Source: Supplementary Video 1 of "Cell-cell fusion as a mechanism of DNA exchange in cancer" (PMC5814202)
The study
The authors use a Cre-loxP system to ask how molecular information passes from cancer cells to non-cancer cells. Mouse B16.F10 melanoma cells express GFP and Cre recombinase; mouse embryonic fibroblasts (MEFs) carry a floxed-stop tdTomato reporter, which is switched on by active Cre.

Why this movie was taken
To follow the origin of tdTomato-positive cells live. B16-GFP-Cre cells were added to adherent reporter MEFs pre-labelled with CellTracker Blue. Green is GFP (B16 cells), blue is CellTracker Blue (MEFs), red is tdTomato (reporter activated by Cre). Single merged confocal panel, untreated culture, stated to run from 2 to 18 h of co-culture, one image every 3–4 min (about 270 frames). No clock is printed. Scale bar 50 µm.

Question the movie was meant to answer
Which cells become tdTomato-positive, when, and what do the green and blue cells do beforehand?

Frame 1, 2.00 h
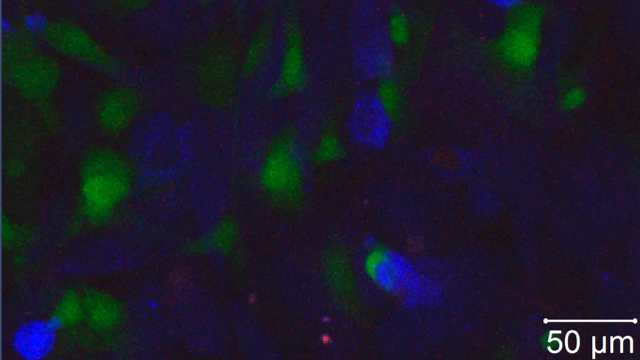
Two cell populations share this dish, and only one carries the signal that can change the other. B16 melanoma cells make GFP and Cre recombinase. The fibroblasts (MEFs) hold a silent tdTomato gene behind a floxed stop and are filled with CellTracker, a dye that becomes trapped in the cytoplasm. A MEF genome can make tdTomato only if active Cre, or RNA encoding it, reaches it and the stop is excised. Vesicle uptake, engulfment, cytoplasmic bridges or cell fusion could each do this. Only fusion would merge whole cytoplasms, so GFP and CellTracker should then mix throughout one cell before tdTomato appears. Because transcription, translation and fluorophore maturation take time, tdTomato should lag Cre delivery by hours.

At 2 h the melanoma cells have settled among the MEFs, some already spindle-shaped and others still compact. CellTracker varies widely, from faint, spread MEFs to a few intensely labelled, rounded ones, which may be poorly attached or stressed. No cell shows convincing tdTomato; the tiny specks and dim haze are probably debris or autofluorescence. Several pairs already touch: a rounded MEF meets a melanoma cell through a small knob carrying both labels, and elsewhere a GFP-positive cell overlaps a MEF. Stacked cells could produce the same overlap, so neither pair yet demonstrates cytoplasmic continuity.

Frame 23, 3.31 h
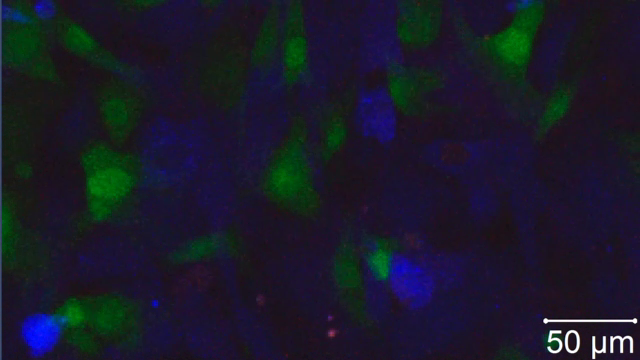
Contact has not become fusion in either candidate pair. The melanoma cell that overlapped a MEF shifts off it over about an hour, until GFP and CellTracker lie side by side with a distinct border. The early overlap was therefore mostly one cell lying over another, not a shared cytoplasm. A small CellTracker patch stays on the melanoma cell's far side, perhaps a fragment or a process of a MEF.

The rounded MEF remains joined to its melanoma neighbour by the knob, now drawn into a narrower link. Soluble GFP would cross a wide opening within minutes, yet the MEF body gains no clear GFP and the melanoma body no clear CellTracker. Adhesion, or a closed or very narrow connection, fits better, though a little Cre could pass unseen.

Elsewhere melanoma cells are spreading and lengthening, probably as integrin adhesions and actin protrusions build, which should widen their contact with MEFs. No MEF shows convincing tdTomato, as expected if any delivery is recent or has not happened.

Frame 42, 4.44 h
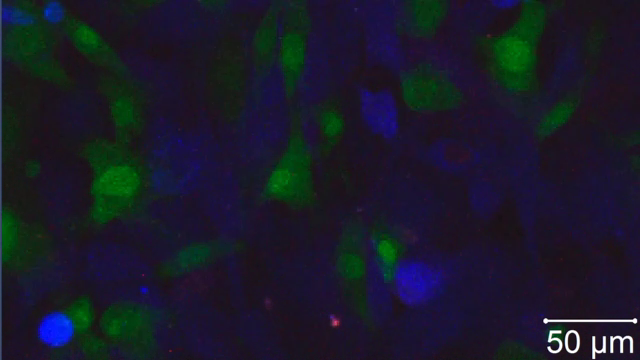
The rounded MEF takes back its link to the melanoma neighbour without merging. The dual-labelled knob shortens and is gone by about 3.7-3.9 h. The MEF then becomes a smooth sphere pressed against the melanoma cell, which has itself pulled apart from the melanoma cell behind it. Actomyosin tension probably drew the knob back into the MEF. The sphere could mean weak attachment, stress or rounding for mitosis; with no nuclear label, these can't be separated. Each body keeps its own dye, so this contact has produced no visible cytoplasmic mixing, though it doesn't exclude a small transfer of Cre.

The second pair also remains side by side with a clear border. A spindle-shaped cell between the pairs is a better candidate to follow: GFP and CellTracker seem to coincide along much of its body throughout this interval. It could be a hybrid or a melanoma cell lying on a MEF. It shows no tdTomato, and neither does any other cell convincingly.

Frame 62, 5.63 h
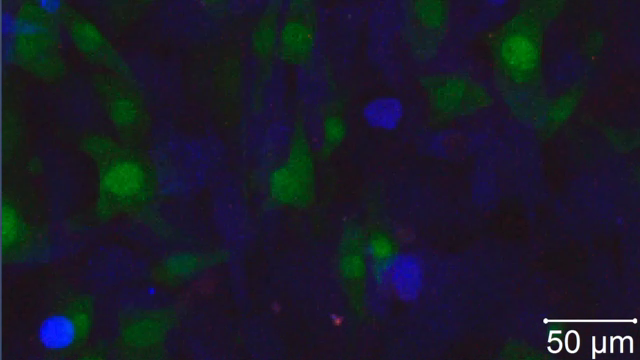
Two MEFs are pulling in their edges, while the dyes still give no clear sign of fusion. The isolated MEF in the upper centre goes from elongated to compact, mostly after about 5.0 h. The MEF of the second pair draws in its far side after about 5.2 h and ends up closer to its melanoma neighbour. Actomyosin contraction with loss of adhesions probably drives both.

My description of that pair's border as clear needs correcting: the melanoma cell's tail beside the MEF carries both signals throughout. The MEF body gains no obvious GFP, so a thin underlying MEF process or engulfed material fits better than open continuity.

The spherical MEF has now stayed round for almost two hours without dividing, which weakens ordinary mitosis and favours poor attachment or stress. Its former melanoma neighbour's partner spreads and shifts away. The dual-labelled spindle cell persists without tdTomato, and the faint perinuclear red in one MEF has not grown, so no reporter activation is evident.

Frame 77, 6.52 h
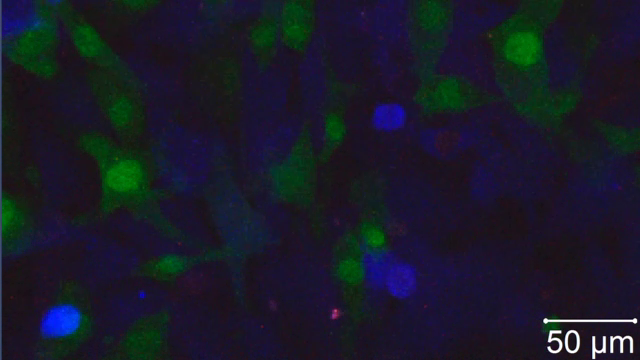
The first strong candidate for melanoma-MEF fusion appears near the centre of the field. A GFP-rich melanoma cell holds its signal until about 6.34 h, dims slightly at 6.40 h, and by 6.52 h has lost about a third of it. In that last step of about 7 minutes, the dim spread MEF beside it fills with GFP along its body and processes, alongside CellTracker, and its gain is about as large as the donor's loss. This match fits soluble GFP diffusing through a newly opened pore into a larger cytoplasm. Vesicle uptake should give puncta and leave the donor bright; lysis would not fill the MEF. The opening itself is not resolved. Cre would probably cross too, so this is the cell to watch for tdTomato, still absent here.

The spindle cell I favoured touches this MEF at its tip but stays GFP-bright, so it is a less likely donor; its own dual signal has weakened, arguing for overlap.

The spherical MEF becomes oval from about 6.0 h, showing it can still change shape. The second pair's compact MEF lengthens toward its melanoma neighbours and develops a waist by about 6.3-6.5 h, without gaining clear GFP. That could be the start of division, or two stacked cells sliding apart.

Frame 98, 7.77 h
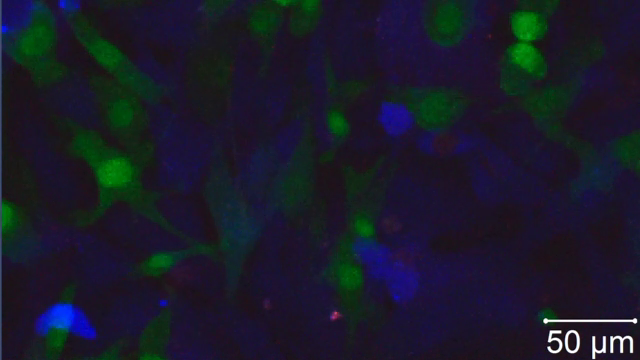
The fusion candidate near the centre keeps its mixed cytoplasm, which strengthens that reading. GFP keeps leaving the donor until about 7 h, when it has lost roughly half, and then holds steady at a level close to the MEF's, as expected if soluble GFP equilibrates through a lasting opening. CellTracker has not evened out: it stays concentrated in the MEF body and shows only weakly in the former melanoma body. That is plausible because the dye binds to cell proteins and would move more slowly than free GFP, but it leaves the sharing of dyes lopsided. tdTomato is still absent, plausible only 1.3 h after apparent Cre entry.

At the right edge, a second dual-labelled body emerges around 7.1 h beside a GFP-positive cell and persists. It may be another fusion, but the edge hides part of the neighbour and overlap remains possible.

The formerly spherical MEF spreads into pointed lobes after about 7.4 h, so it is viable and has regained adhesion. GFP coincides with its dye only where the underlying melanoma spindle crosses it, favouring stacking.

In the upper right, a melanoma cell rounds up and brightens by 7.35 h, probably through thickening, then divides into two GFP-rich daughters by 7.77 h, so B16 cells are proliferating.

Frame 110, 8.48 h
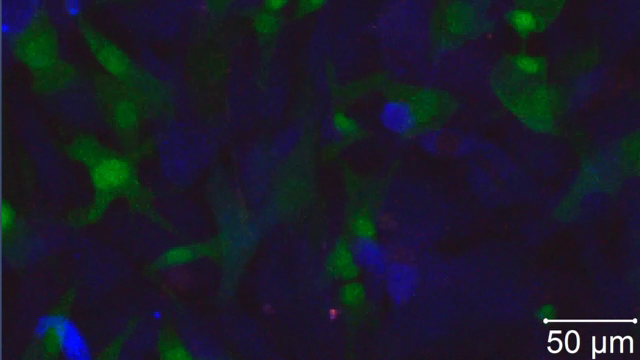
The suspected hybrid near the centre keeps GFP and CellTracker mixed through its body and processes, about 2 h after the apparent fusion. It has no convincing tdTomato, which still fits a lag for excision, expression and maturation. The dual-labelled cell at the right edge lengthens, with both dyes extending into its process, so a hybrid becomes somewhat likelier than simple overlap, though its link to the GFP-positive neighbour remains unresolved.

B16 cells keep proliferating. The upper-right daughters move apart but stay joined by a thin GFP-containing thread, probably the cytokinetic bridge before abscission. Beside the second pair's MEF, a melanoma cell rounds up by about 8.1–8.4 h and appears as two bodies by 8.48 h, consistent with division.

Close contact elsewhere does not mix cytoplasms. A melanoma cell extends along the isolated upper MEF, which stays compact without clear GFP. The lower-left MEF bends around its melanoma neighbour, and the dyes coincide only where they overlap.

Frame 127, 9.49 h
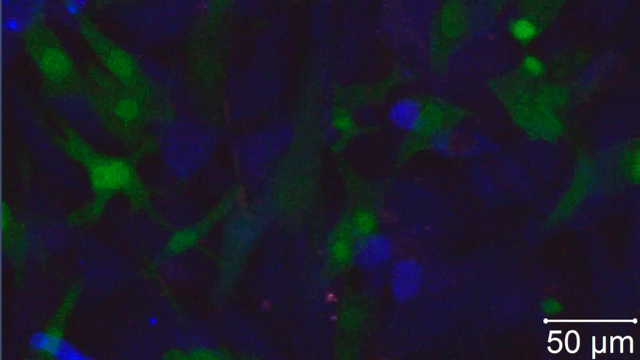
The first weak tdTomato probably appears outside the central hybrid, in a patch of CellTracker-positive cytoplasm at the upper edge. A diffuse, tapering signal rises above its surroundings there from about 9 h, as slow reporter synthesis in a spread cell would look, but it is still faint. The hybrid body keeps both dyes and, 3 h after apparent fusion, shows no more tdTomato signal than melanoma cells of equal GFP brightness. A thin streak persists beside its narrowing upper-left arm from about 8.66 h. Soluble tdTomato should fill the cell, so the streak fits a separate slender process or autofluorescence better.

The dual-labelled cell at the right edge elongates and GFP becomes stronger relative to CellTracker. Continued GFP entry or synthesis in a hybrid could do this, as could a melanoma cell sliding over a MEF.

The lower-left MEF shifts beneath the melanoma spindle and the overlap stays at their crossing, again favouring stacking. Beside the second pair, the lower presumed daughter dims and flattens by 8.84 h, consistent with spreading after mitosis. The MEF there finishes separating into two compact bodies by about 9.3 h, without clear GFP gain despite long contact. The two share nearly the dye the single body held, so it may have divided, though two stacked cells moving apart would look alike.

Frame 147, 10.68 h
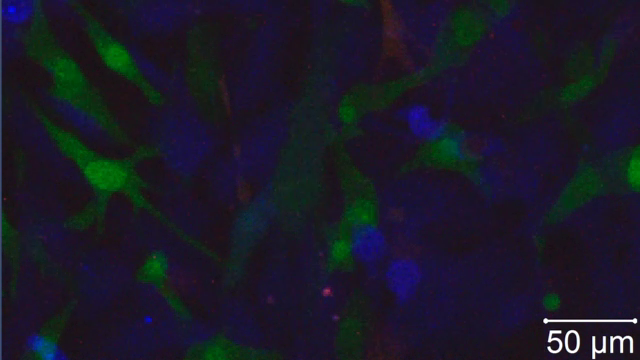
The first convincing tdTomato signal appears, in a spread, tapering cell at the upper edge. Already faint when this interval opens, it rises about threefold by 10.7 h and fills the body and a thin process as a soluble reporter should. The steady rise in place fits synthesis there after Cre excised the stop, better than a bright cell moving in. Weak GFP fills the same outline, which formed within CellTracker-positive cytoplasm. The cell may therefore be a melanoma-MEF hybrid with diluted GFP, but no merging was seen and part of it lies outside the field. A fainter tdTomato patch is also emerging at the lower edge by about 10.6 h.

The thread near the centre strengthens and now has a swelling where it meets the hybrid. The hybrid body keeps both dyes without tdTomato four hours after apparent fusion, so the thread probably belongs to a separate slender cell.

In the upper right, a broad melanoma cell and the adjoining daughter vanish together within one 4-minute step at about 10.3 h, and the other daughter follows by about 10.5 h. Their neighbours stay intact, so these cells probably detached, perhaps because adhesion was weak after division.

In the right-edge candidate, CellTracker becomes hard to see, weakening the case for a hybrid.

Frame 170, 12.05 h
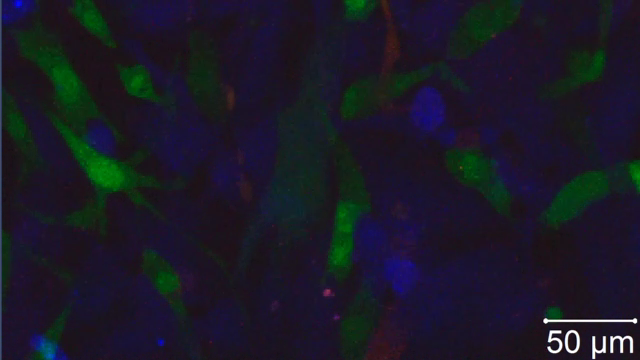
A second cell now probably makes tdTomato: a faint signal beside a melanoma cell at the lower edge strengthens after about 11.4 h and looks cell-shaped by 12.05 h. The positive cell at the upper edge stays bright while narrowing, so its reporter expression persists. Both extend outside the field, leaving their fusion histories unknown.

The central hybrid remains tdTomato-negative about 5.5 h after apparent fusion. Its CellTracker-rich lower end joins a broader body with more even dye, consistent with continued mixing. The missing reporter could mean slow activation or too little Cre activity, or that fusion was misread. The reddish thread remains in separate segments.

Beside the compact upper MEF, the melanoma cell moves away with GFP but little CellTracker, confirming overlap. The right-edge candidate likewise now looks GFP-only, so I no longer favour a hybrid there. In the upper left, a melanoma cell rounds up and splits by 11.4 h, probably dividing. Nearby, a MEF compacts between two melanoma cells without visibly gaining GFP.

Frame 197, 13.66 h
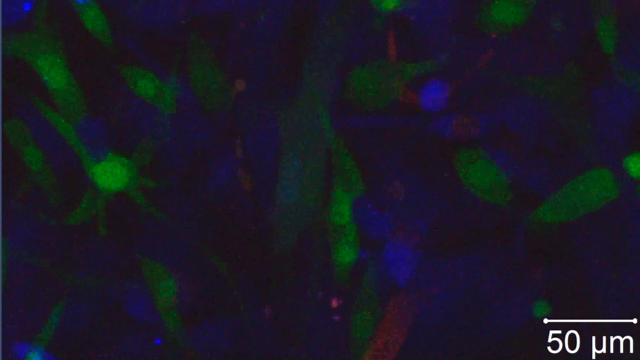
The central hybrid probably begins making tdTomato, the first case here in which apparent fusion can be linked to reporter activation in the same cell. From about 13 h a weak, diffuse tdTomato signal rises through its whole body above the level in melanoma cells of equal GFP brightness, and it is still faint at 13.66 h. A lag of about 6.5 h after GFP entry is plausible for Cre import, excision, expression and maturation. The hybrid also retracts its lower processes and draws into one narrower body that keeps both dyes.

The tdTomato-positive cell at the lower edge is now convincing: its reporter strengthens across a broad, elongated body, as expected for continued synthesis after excision of the stop, although more of the cell may also have entered the field. It lies against a GFP-positive melanoma cell but shows little GFP itself, so this contact does not reveal how Cre arrived.

The tdTomato-positive cell at the upper edge thins to a narrow process. Thin tdTomato-containing strands become clearer on either side of the compact upper MEF, especially after about 12.8 h. They may be extensions of that cell passing beneath the melanoma cell, but continuity is unresolved, and the MEF's tdTomato tint could be overlap.

The star-shaped melanoma cell rounds its body by 12.8 h while keeping its arms, possibly approaching mitosis, but has not divided.

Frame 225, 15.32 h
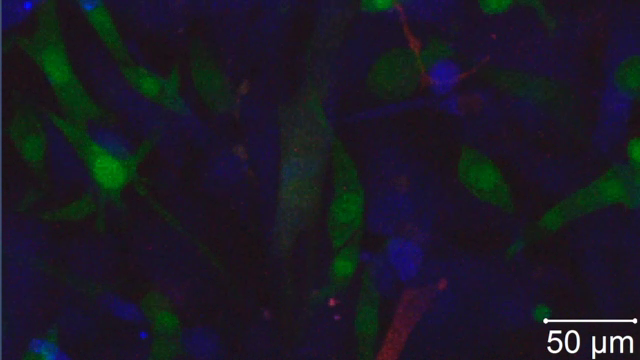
The central hybrid is now clearly making tdTomato. The signal that began near 13 h roughly triples over this interval and by 15.3 h fills the body diffusely, as expected for a soluble protein made inside it. GFP holds steady or rises slightly while tdTomato climbs, so loss of another label does not explain the change. My doubt about productive Cre transfer there weakens: GFP entered this cell near 6.45 h, and the reporter followed about 6.5 h later. CellTracker now concentrates in an oval, with the brightest GFP just beside it along the cell's long axis. Because melanoma nuclei in this field concentrate GFP, these could be two nuclei in one cytoplasm, though no nuclear label confirms it.

The tdTomato strands around the compact MEF thicken and meet beside it, making one slender cell continuing from the upper edge likelier. The lower tdTomato-positive cell narrows and extends a process with a bright tip, so it remains motile.

The star-shaped melanoma cell respreads without dividing, arguing against my suggestion of approaching mitosis.

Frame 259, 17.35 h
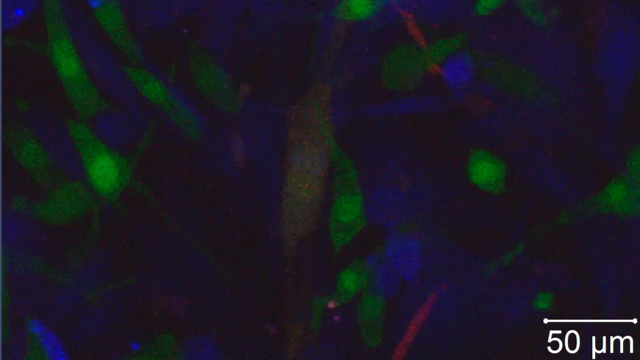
The central hybrid keeps accumulating tdTomato. Over about two hours the reporter more than doubles through its body, reaching the upper arm and, after about 16.7 h, a lengthening lower process. GFP persists. CellTracker remains clearest in a central oval, and GFP and tdTomato are brightest in a zone about 15 µm farther along the cell, perhaps two nuclear regions side by side. About 11 h after apparent fusion, the cell carries both lineage labels plus the activated reporter, strongly supporting Cre delivery through a shared cytoplasm, although the pore itself was never resolved.

The slender tdTomato-positive cell draws in its far branch between about 15.7 and 16.3 h, then withdraws across the compact MEF. The MEF is left without clear tdTomato, so its earlier tint was overlap. The lower tdTomato-positive cell thins to a narrow strip; its origin, like the slender cell's, remains unseen.

The isolated melanoma cell to the right loses its tips and rounds, probably by contraction or approaching mitosis, but has not divided.

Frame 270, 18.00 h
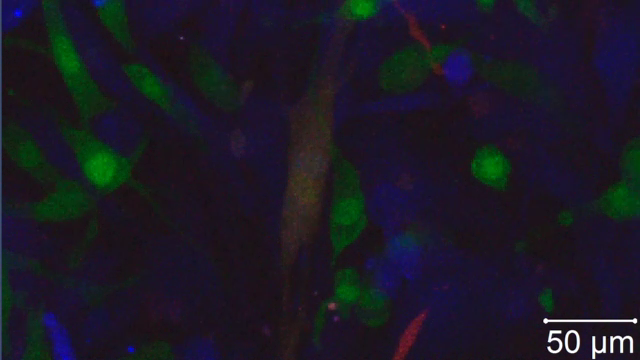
The central hybrid ends the movie as a stable cell that is still making tdTomato. The reporter stays diffuse through the body, upper arm and lower process alongside GFP. CellTracker is still concentrated in its central oval and has not evened out, beside the zone richest in GFP and tdTomato. This remains the only tdTomato-positive cell whose history is visible: apparent cytoplasmic merging near 6.45 h, then reporter activation about 6.5 h later. Fusion explains that sequence best, but the other two positive cells can't be assigned a route.

The lower tdTomato-positive cell draws its tip back, while the slender one stays against the compact MEF. The right-edge melanoma cell loses its long process, leaving a GFP-containing bead, probably a retraction remnant.

The rounded melanoma cell keeps a bright, nucleus-sized core within dimmer cytoplasm, favouring contraction over mitosis. Beside the lower melanoma pair, one end of a MEF gains a weak patch of GFP at about 17.4-17.5 h, after a melanoma process that had reached it withdraws. The patch then stops growing and the rest of the MEF gains none, so overlap is likelier than fusion.

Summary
B16 melanoma cells carry GFP and Cre, and MEFs carry CellTracker and a silent tdTomato gene that needs Cre to excise its stop. From 2 to 6 h the melanoma cells spread, migrate and touch MEFs, usually without mixing dyes. The knob joining a rounded MEF to a melanoma cell, for example, withdraws by about 3.9 h. Around 6.4–6.5 h a central melanoma cell suddenly dims as an adjoining MEF fills with a similar amount of GFP, the movie's best evidence for cytoplasmic merging. GFP nearly evens out by about 7 h, while CellTracker stays concentrated on the MEF side. Meanwhile a melanoma cell in the upper right divides by 7.8 h; its daughters and a broad neighbour vanish at about 10.3–10.5 h, probably by detaching. A tdTomato-positive cell emerges at the upper edge from about 9 h and is convincing by 10–10.7 h; another emerges at the lower edge from about 10.6 h and is convincing by 13.7 h. The central hybrid begins making tdTomato at about 13 h. The reporter then builds up in its body and processes through 18 h, while GFP persists.

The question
The movie answers this partly. One tdTomato-positive cell has a visible history: GFP-positive and CellTracker-positive cytoplasms appear to merge (6.40–6.52 h), both dyes persist (9.49 and 13.66 h), and tdTomato rises from about 13 h, is clear by 15.3 h and continues to build. This supports Cre delivery by fusion, with a lag of about 6.5 h, although the pore was never resolved and the nuclei were not labelled. The other two positive cells extend outside the field. The upper one carries weak GFP and arose within CellTracker-positive cytoplasm, so it may be a hybrid too; the lower one shows little GFP. Neither route was seen, so vesicles or other transfer cannot be excluded. Most melanoma–MEF contacts produced no visible mixing or tdTomato.

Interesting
1. Prolonged contact rarely led to mixing. The MEFs beside the second melanoma pair stayed separate for hours, so membrane competence for fusion, not adhesion, may be limiting. I am confident about the lack of obvious mixing, less so about the cause. Blocking actin elongation reduced hybrid formation between breast cancer and stromal cells (PMC6412741), so membrane-labelled cells, imaged in three dimensions with fusogens or actin regulators perturbed, would test this here.

2. Much of the GFP moved within about 7 minutes, but tdTomato took about 6.5 hours. Slow Cre entry into the MEF nucleus, excision or reporter accumulation could set this delay. The order is fairly secure in one cell; the cause is a guess. Tagged Cre, nuclear labels and MEFs given Cre directly would separate the steps.

3. The upper and lower tdTomato-positive cells had less GFP than the hybrid. They could reflect transfer without fusion, or hybrids that diluted or lost GFP. In two companion movies of this co-culture, cells with dim GFP were also the ones that became strongly tdTomato-positive, which favours dilution. Confidence is low because their pasts are unseen. Wider-field tracking, genotyping of sorted cells for both parental genomes, and cultures separated by a porous membrane would distinguish these.

